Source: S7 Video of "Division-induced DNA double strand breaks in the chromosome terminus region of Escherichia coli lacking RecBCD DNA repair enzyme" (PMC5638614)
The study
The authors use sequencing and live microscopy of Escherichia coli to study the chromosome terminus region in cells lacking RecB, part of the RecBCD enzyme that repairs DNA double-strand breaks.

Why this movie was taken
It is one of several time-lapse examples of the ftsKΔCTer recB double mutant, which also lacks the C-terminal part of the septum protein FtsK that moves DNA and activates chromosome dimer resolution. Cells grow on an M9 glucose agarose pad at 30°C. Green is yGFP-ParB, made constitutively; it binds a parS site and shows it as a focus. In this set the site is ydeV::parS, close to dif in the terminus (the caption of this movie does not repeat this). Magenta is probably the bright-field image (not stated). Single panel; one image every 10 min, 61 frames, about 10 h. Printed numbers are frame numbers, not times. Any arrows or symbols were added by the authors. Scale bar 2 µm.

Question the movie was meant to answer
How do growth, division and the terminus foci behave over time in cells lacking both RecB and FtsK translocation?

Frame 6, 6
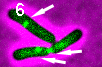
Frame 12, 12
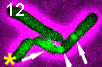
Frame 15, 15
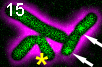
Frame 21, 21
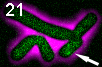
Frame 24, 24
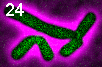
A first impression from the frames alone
The last focus to fade sits at the older division pole, not beside the new septum. The focus that survives the far daughter's division lies at the pole made by the first division, at the opposite end of the short cell from the new septum. It is compact at frames 18-19, diffuse at 21 and lost by 23-24. A cut made by the newest septum is therefore not the simplest source of this loss. Inference: the damage could date from the first division, or from the parting at frames 14-15, with the ends eroding for an hour or more before reaching parS. This would reassign the loss from the second division to the first and imply a long, variable delay between break and focus loss.

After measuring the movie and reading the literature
Last DNA spot fades at the older pole
In one bacterial lineage that had already stopped growing, the last visible spot marking the chromosome's terminus fades at the pole made by the earlier division, far from the new division site and 40-50 minutes after its sister spot, but one cell and one marker cannot show when or whether the DNA broke.

What cannot be tested comes first: with one locus, no DNA label and one lineage, neither the time nor the existence of a break can be read from this movie.

What is seen, in one cell, agrees with the first reader. After the far daughter's division the last focus lies at the pole made by the first division, 1.2-2.0 um from the new septum depending on how the septum is located. It is compact at frames 17-20, weaker at 21, and no compact spot remains from 22. Its sister, beside the new septum, goes 40-50 min earlier. Two cautions apply. The focus was already diffuse once, at frame 16, and recovered; and the bright-field image darkens and loses a little sharpness at frames 21-22. The compact spot does not return through frame 30, so loss is still the better reading.

The place has an ordinary explanation. In slow-growing E. coli the terminus of a newborn cell lies near its newest pole and later moves to mid-cell. A copy that did not centralise would sit here; that step is inference.

The time does not need a septum either. With measured edges, the right lineage stops elongating by about frame 12, before both losses. The left pair's measurable arm is also flat over frames 15-30, so the arrest may be shared stress; it also fits an earlier break, which counts for the first reader. Foci vanish without division in two other cells of this genotype: the long cell in this movie, frames 9-10, and one cell in S6, frames 31-32. Neither had just divided, so they are analogies.

A cut at the newest septum remains possible. ydeV is 10 kb from dif, about 3 um of extended DNA, so distance alone does not exclude it. The paper attributes double losses in 12% of ftsK recB divisions to dimer breakage, but at division, as in S5 frames 30-31, not 40-50 min apart.

Sampled views of five other movies show no second case.

The authors arrow and star this very focus and say such cells lose foci and die from other problems. The figures opened contain no ftsK recB micrographs. Their later paper already lets damage in one generation cause terminus breaks at later divisions, with slow degradation of ends. What is left is a position and a lag in one cell: an irregular loss of a known kind. Flanking loci and many lineages scored by pole age would decide.

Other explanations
1. Break from the first division or the parting, with slow erosion (the first reader), about 15%. Test needed: order of loss of markers either side of dif; cannot be run. For: the focus is at that pole; the near daughter loses its focus at the parting, frames 14-15; growth stops by frame 12, before the second septum closes; ends are slowly degraded without RecBCD. Against: ydeV is 10 kb from dif yet the focus persists about 2 h after the first division, with a transient dip at frame 16; two foci marked at 17.
2. Cut at the second septum in a dimer or trapped terminus, with later erosion in the short cell, about 20%. Test needed: a DNA label across the septum; not available. For: both products end focus-less; 12% of ftsK recB divisions lose both foci; 10 kb of extended DNA is about 3 um (established knowledge), more than the measured 1.2-2.0 um. Against: the losses are 40-50 min apart, whereas reported double loss is at division; in S5 the marked double loss is visible within one frame, 30 to 31.
3. Optical or reporter effect, about 10%. For: bright-field darkening and lower sharpness at frames 21-22; colony-wide brightness swings. Against: the compact focus stays absent at 23-30; long-cell green is level (55-64) over 19-23.

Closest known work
Nearest: PMC5638614 (opened, source): same event, starred, attributed to other problems. Left over is only its position at the older-division pole and the 40-50 min lag behind the sister focus, in 1 cell. PMC5862497 (opened): sigma-chromosome model; earlier damage leads to terminus breaks at later septa, and ends near dif are slowly degraded. Same: damage can precede visible loss by a generation. Differs: focus loss is placed at septum closure. PMC10657355 (opened): the terminus starts at the new pole and moves to mid-cell; explains the place, not the loss. PMC3320595 (opened): linear DNA in recBC-deficient cells is slowly degraded, mainly by RecJ; no single-cell timing in the passages read. PMC5391129 and PMC5345879 (not opened; search abstracts only): terminus segregation and FtsK.

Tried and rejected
Withdrawn from my draft: 'the focus stayed compact for about 2 h' (it was diffuse at frame 16), 'a diffuse cap persists to frame 26' as evidence of signal (the upper product reaches similar contrast), and 'bright-field sharpness is steady' (it dips at 21-22). Whole-field area as a growth measure was rejected because display changes alter the mask. In a check the right-arm ray of the left pair stuck at 0.25 um and is discarded; in a check some edge rays failed and are blank. The far-pole signal at frame 20 in a check is the yellow star. Full tracking of the other movies was not attempted.

